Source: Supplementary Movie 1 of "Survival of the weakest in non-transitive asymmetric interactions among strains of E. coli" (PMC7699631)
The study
The authors engineer three E. coli MG1655 strains, each releasing a different toxin (colicin) and carrying immunity to its own toxin and to that of one other strain, so that they compete in a rock-paper-scissors loop: Red (colicin E3) attacks Green, Green (colicin E7) attacks Blue, and Blue (colicin V) attacks Red. They test how such a community changes over time on solid medium.

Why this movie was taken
It is one of a series of plates seeded at different starting densities. The strains, at 1:1:1, were diluted 1:1000, mixed randomly with glass beads on an LB agar plate (100 mm Petri dish) and grown at 37 °C. Every 24 h the lawn was replica plated onto fresh agar and the whole plate imaged. Red is mKate2 (Strain Red), green is sfGFP (Strain Green); blue is a false colour computed from areas lacking both signals, assigned to Strain Blue. One image per day; the printed label gives the day, from 3 to 29. No scale bar.

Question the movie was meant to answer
How does the area held by each strain change over repeated daily passages, and which strains are present at the end?

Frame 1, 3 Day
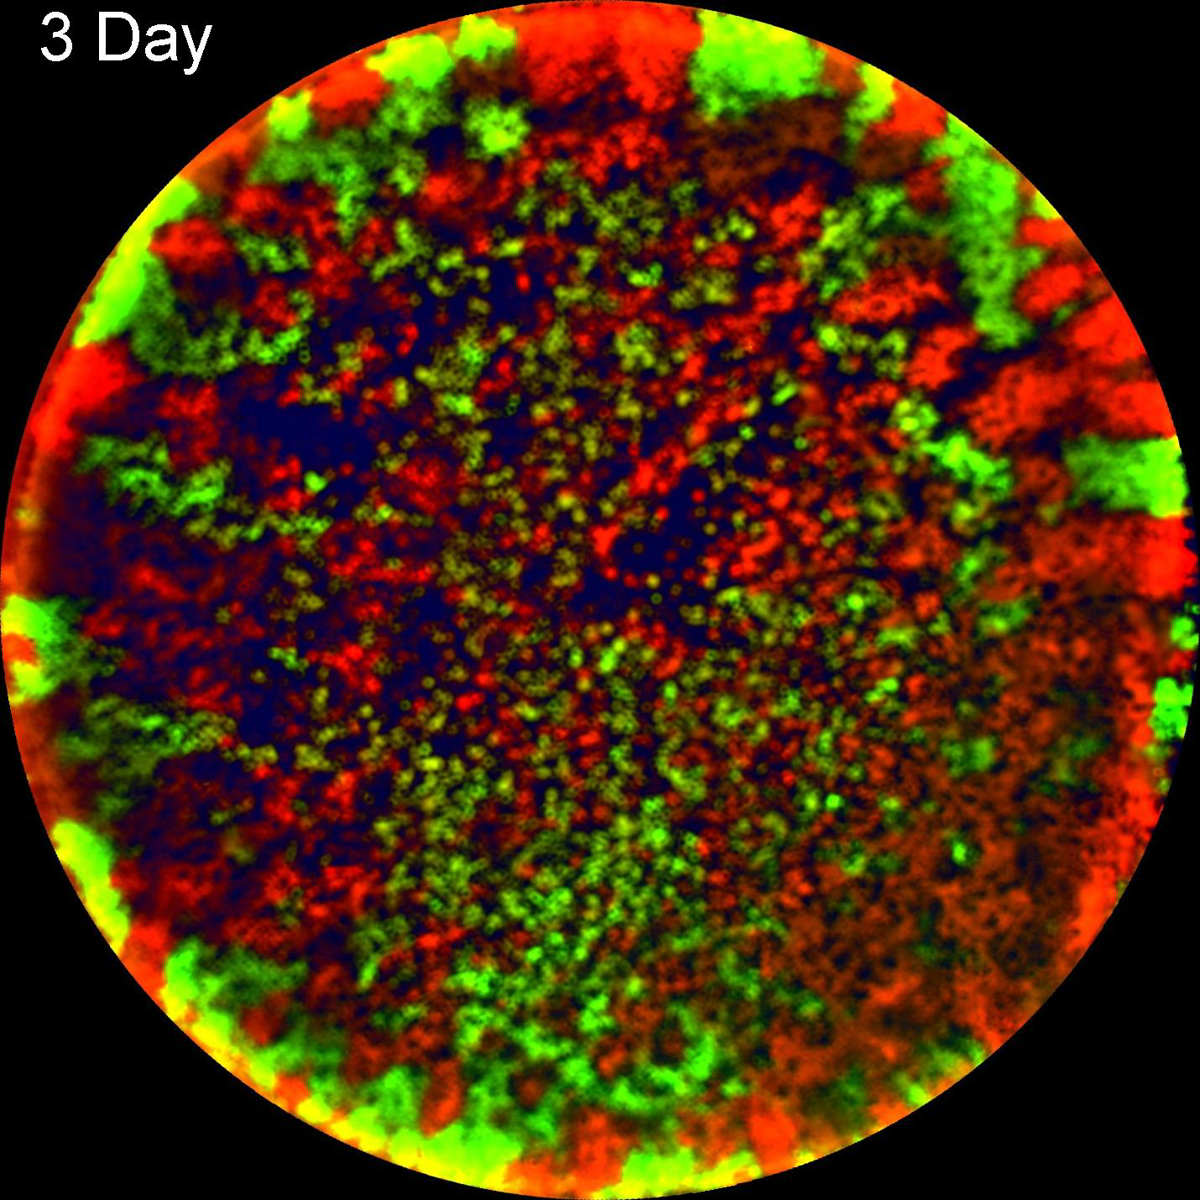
This lawn holds three E. coli strains that can kill one another only in a cycle. Strain Red's colicin E3 cleaves 16S rRNA and stops translation in Green, Green's colicin E7 is a DNase that kills Blue, and Blue's colicin V disrupts the inner membrane of Red. From other work, the E colicins are freed when producers lyse, sometimes few of them but at a contested edge nearly all (shown for colicin E2, PMC7372221), whereas colicin V is exported by a transporter (PMC12511343). Toxins diffuse only short distances through agar, so killing should be concentrated where a patch meets its victim, and the winner's growth can fill the cleared ground. Daily replica plating renews nutrients while roughly preserving the map, so the experiment asks whether local chasing sustains all three strains or lets one take over.

At day 3 the community is still finely mixed, though Red already holds the largest share, roughly half the interior against about a fifth for Green. Across the interior, small clusters marked by mKate2 or sfGFP interlock, many sfGFP clusters being colony-sized spots or rings, as expected from dense random seeding. Territory assigned to Strain Blue threads between them and is broadest in the centre and on one flank; because it is inferred from missing fluorescence, some could be sparse growth. Near the rim, Red and Green already hold larger coherent sectors, probably reflecting sparser seeding there or uneven transfer. No strain excludes the others yet.

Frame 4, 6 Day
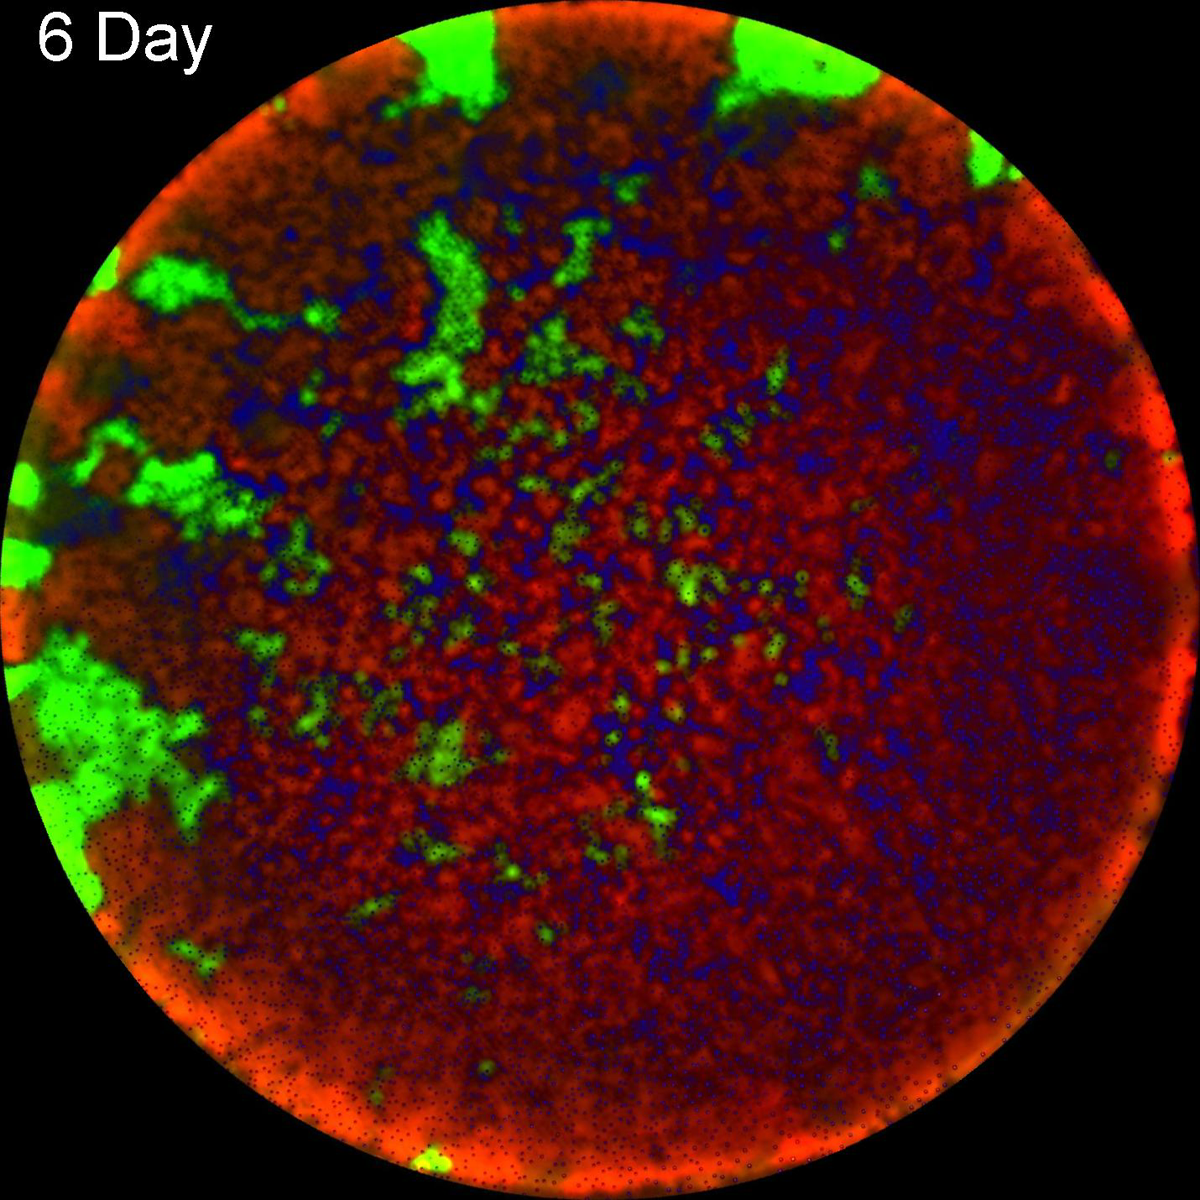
Strain Red is winning the first round by eliminating Strain Green, which cannot retaliate because Red is immune to colicin E7. Green's loss comes in two steps rather than steadily. Its dense colonies on one flank, filling about a quarter of that quadrant at day 3, are almost gone a day later, probably because Red was already thick around them. Elsewhere Green changes less until day 6, when its interior share falls from about 22% to 9% in a single passage and a rim sector on another flank all but vanishes. mKate2 territory now covers over three quarters of the interior. Green persists best in broad rim patches, the largest of which grows up to day 5 and then holds its area. This fits killing at borders, since small colonies are mostly edge, whereas large patches have sheltered interiors that can reseed each replica.

Strain Blue's broad day 3 areas have broken into fine threads woven through Red, so its colicin V is not yet visibly driving Red back. Dark margins around some Green islands could be cleared ground rather than Blue. Losing Green probably also removes Blue's only killer, which could later favour Blue.

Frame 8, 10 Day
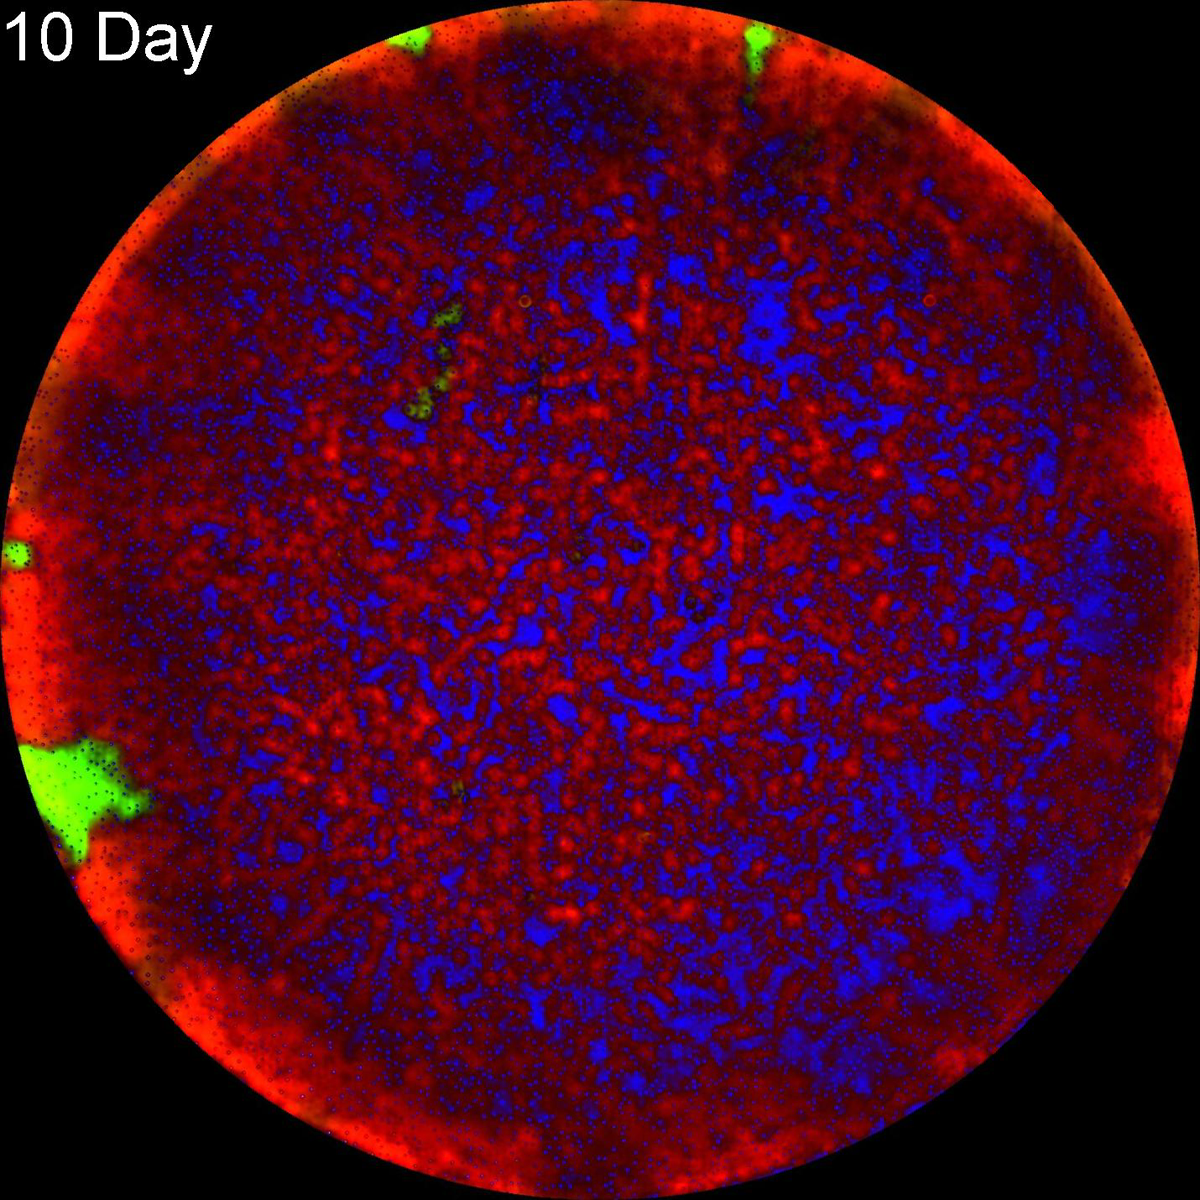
Strain Green is collapsing and Strain Blue is starting to take ground from Red, so the chase is moving to its next step. Green's interior islands drop out under colicin E3, the smallest mostly first, until by day 10 only a broken remnant of the longest strip stands out, with a few faint colony-sized spots elsewhere in the interior. The sfGFP display is also dimmer at day 10, so more small survivors may be hidden. The broad rim patches last longer but now erode as well, so a sheltered interior delays Green's loss without stopping it.

With its only killer almost gone, Blue's threads widen and join into a branching network that breaks Red's interior into spots and short cords. Its inferred share rises from about an eighth of the interior at day 6 to somewhat over a quarter at day 10. Colicin V is probably killing Red along these borders. Red cannot answer because Blue is immune to E3, and the fine mixing gives Blue a very long front. Red holds best in coherent rim sectors, where few Blue neighbours are visible. The largest step comes at day 8; Blue's sudden prominence at day 10 is mainly a brighter display, since its area rises only slightly from day 9.

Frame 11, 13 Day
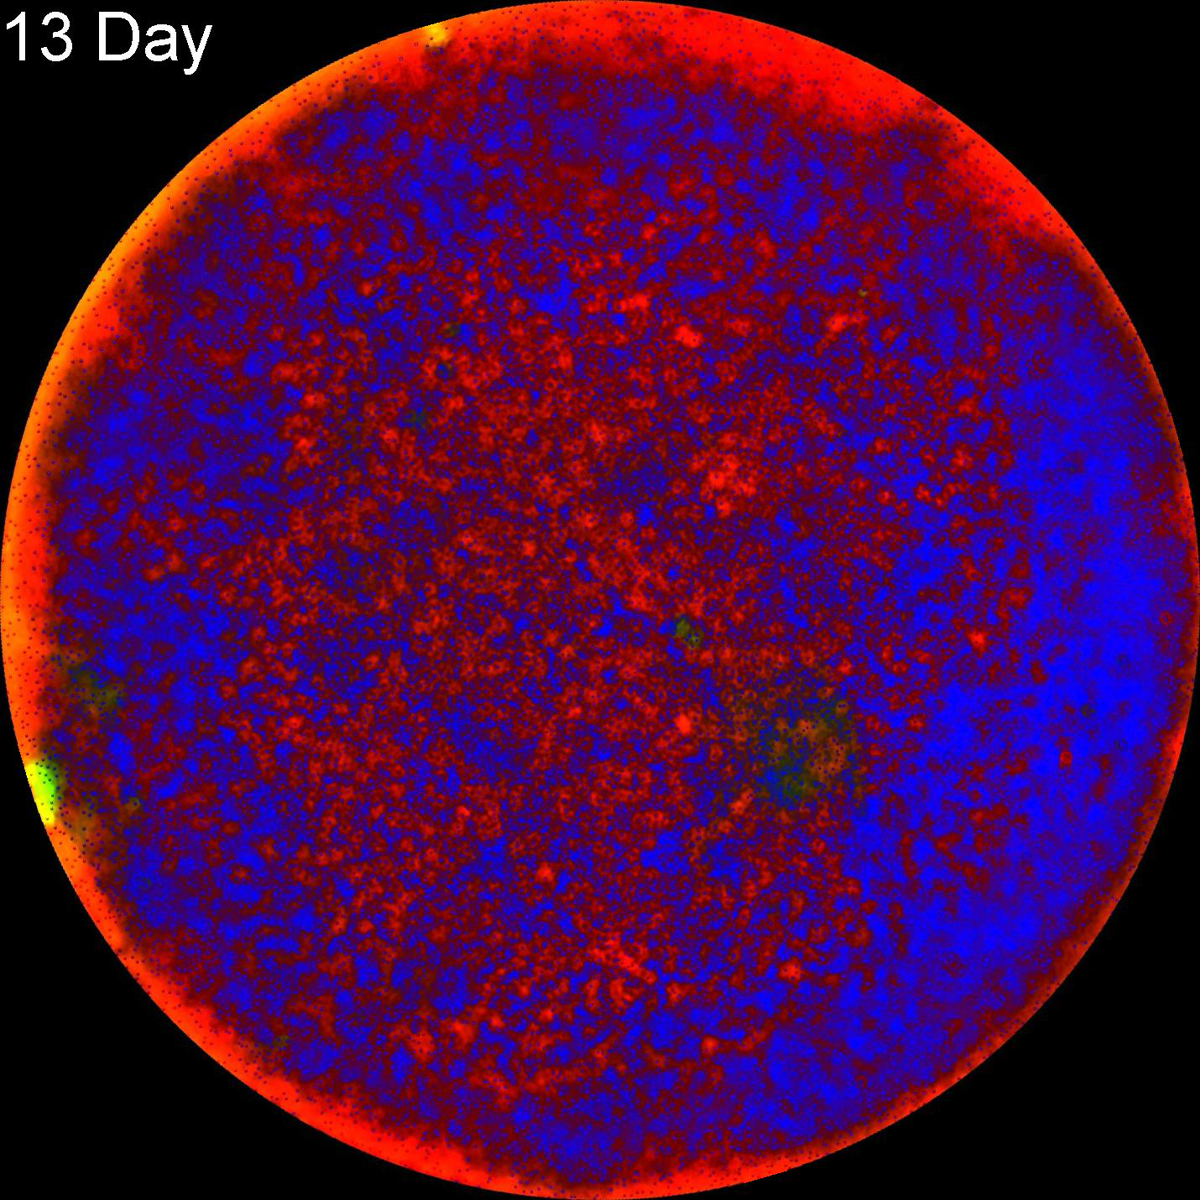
Strain Blue is now driving Red back on a broad front, as expected if colicin V is killing Red and little Green remains nearby to stop Blue. Blue's inferred share rises from somewhat over a quarter of the interior to about half by day 11 and then holds, although daily scaling makes the exact area uncertain. Over these three days its threads fuse into a nearly continuous territory along one flank. Red's rim sector there shrinks to small patches by day 12 and then a thin margin, so coherent sectors only delay its loss. Red still holds much of the rim and a finely mixed centre.

Green's largest rim patch loses about a third of its area by day 12 and four fifths of the rest by day 13, leaving a sliver. Several small interior islands are still visible at day 11, but by day 12 only the strip and one central cluster stand out, and by day 13 only a dim trace of that cluster. A faint, diffuse sfGFP patch appears beside Blue's territory only at day 13. It could be Green cells smeared there by replica plating, or background; if alive and among Blue, they could attack with colicin E7.

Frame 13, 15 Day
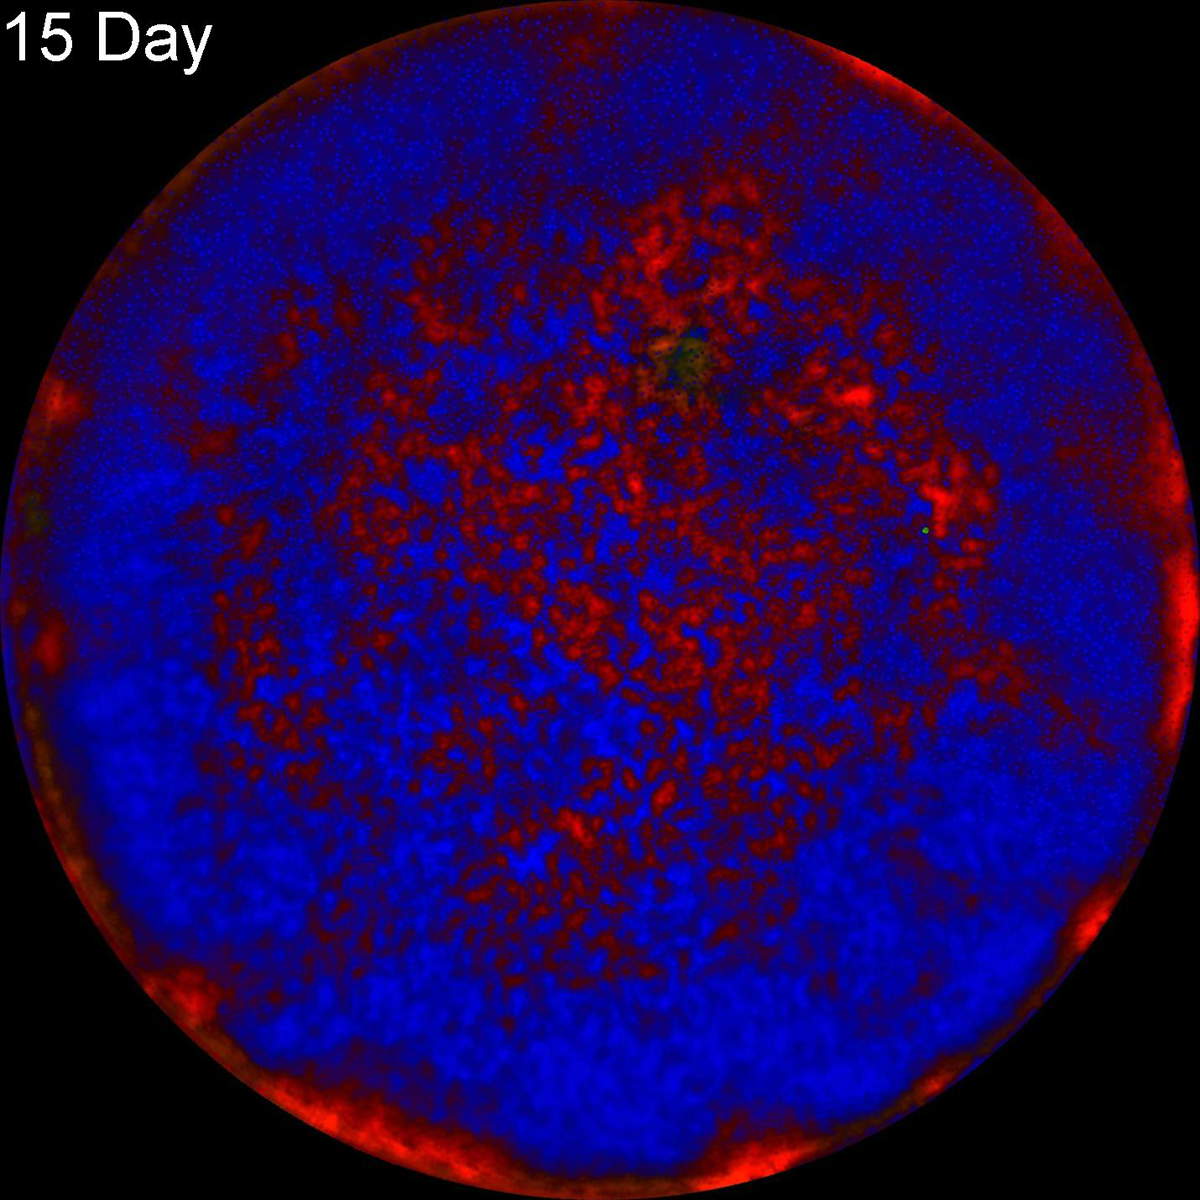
Strain Blue has become the majority, and Red's territory is splitting into a shrinking central network and a broken rim. Blue gains first in the interior, where by day 14 Red's fine mosaic is reduced to scattered spots and Blue's inferred share jumps from about half to about four fifths. By day 15 Blue has joined into a broad belt around the centre, and Red's nearly continuous rim breaks into separate patches. Colicin V probably now reaches those rim sectors along their whole inner edge. The day 15 plate is turned by about half a circle; with that allowed for, Red's surviving network still overlies its day 14 pattern. Its cords are coarser than the day 13 mosaic, consistent with the smallest clusters dying first, though replica smearing could also merge them. Their brighter look than at day 14 may only be scaling.

Green's bright rim sliver survives at day 14, and a very dim trace may remain of its central cluster, but neither site shows sfGFP at day 15. A tiny point elsewhere is of uncertain identity. The diffuse day 13 patch is absent at day 14, and the similar one at day 15 lies on different ground even after the plate's turn, so both were probably background rather than living Green. Blue therefore has no visible opponent able to kill it.

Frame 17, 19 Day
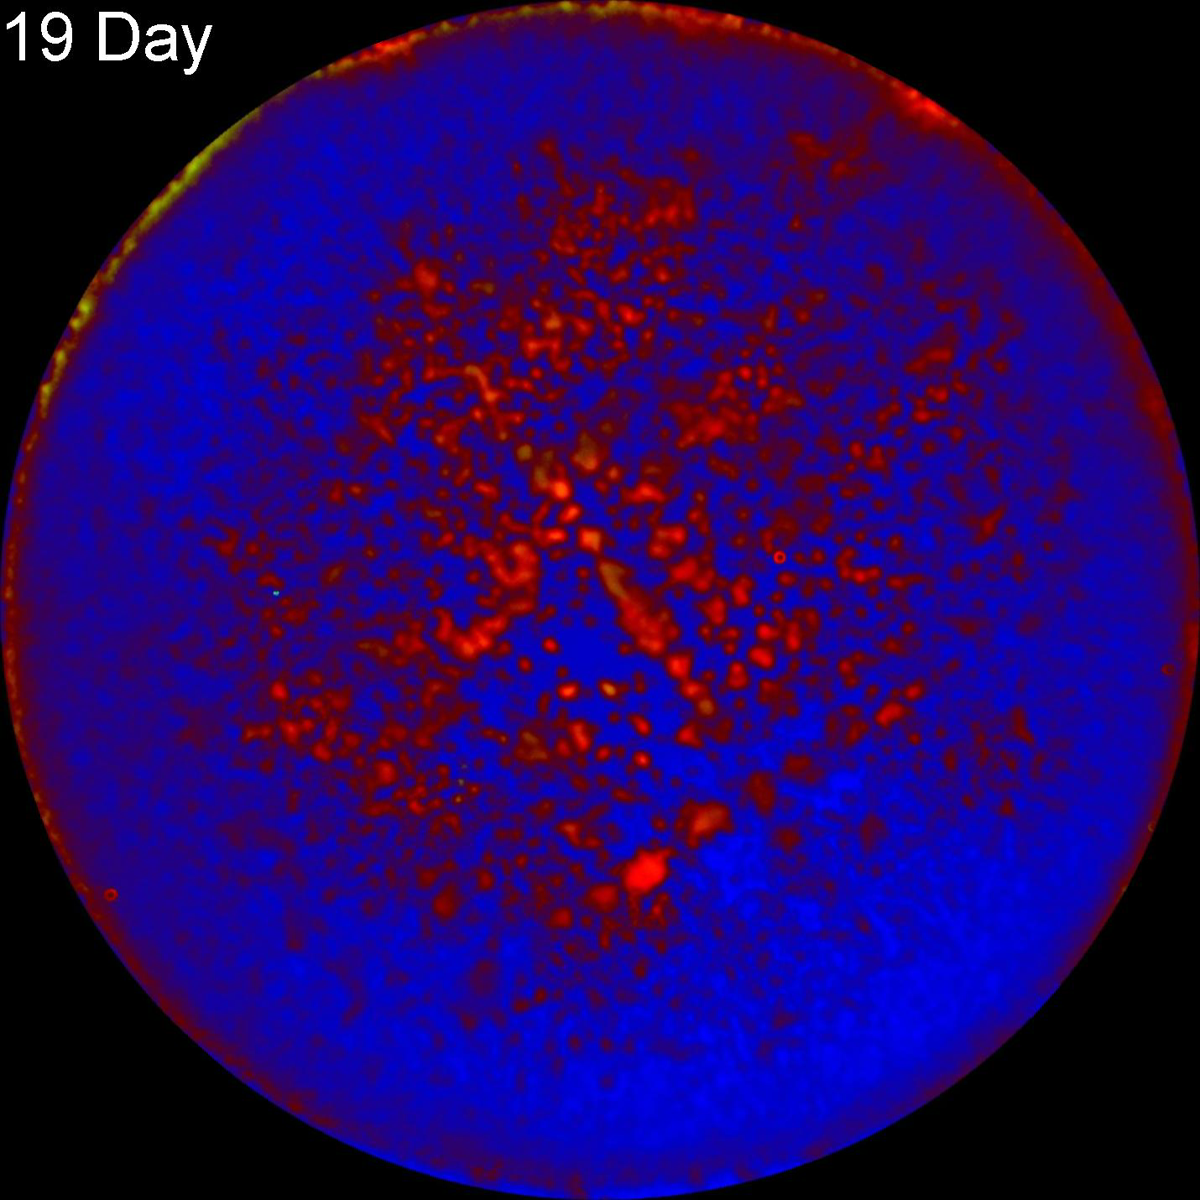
Strain Blue is isolating Red's last interior populations, with at most a trace of Green left to check it. Red's connected cords at day 15 are mostly separate spots by days 17-19, set in nearly continuous Blue territory, and its thick rim patches give way to a thin, uneven margin. With Blue on every side, each small Red cluster is probably exposed to colicin V around its whole edge. Red's stronger look at days 16 and 19 is partly scaling, so I would not call either a rebound.

Red is nonetheless not cleared. The plate is turned by a different angle each day, but Red's spots keep the same arrangement on the lawn, so replica plating carries living cells over. Some spots at day 19 are coarser and aligned in a streak, which suggests smearing. Transfer may keep reseeding survivors, or some cells may have become resistant to colicin V; the images cannot separate these.

Green may survive in one small refuge. At day 16 a weak mixed sfGFP spot, among the strongest on the plate, lies within about 1 mm of where a Green interior island stood at days 10 and 11, and at day 19 a few faint sfGFP points lie on that same ground. Neither shows at days 17 or 18, when the sfGFP display is very dark. By contrast, a bright spot with both signals at day 18 leaves nothing at its site on day 19, and the mixed rim signal is more like debris or edge background than growing cells.

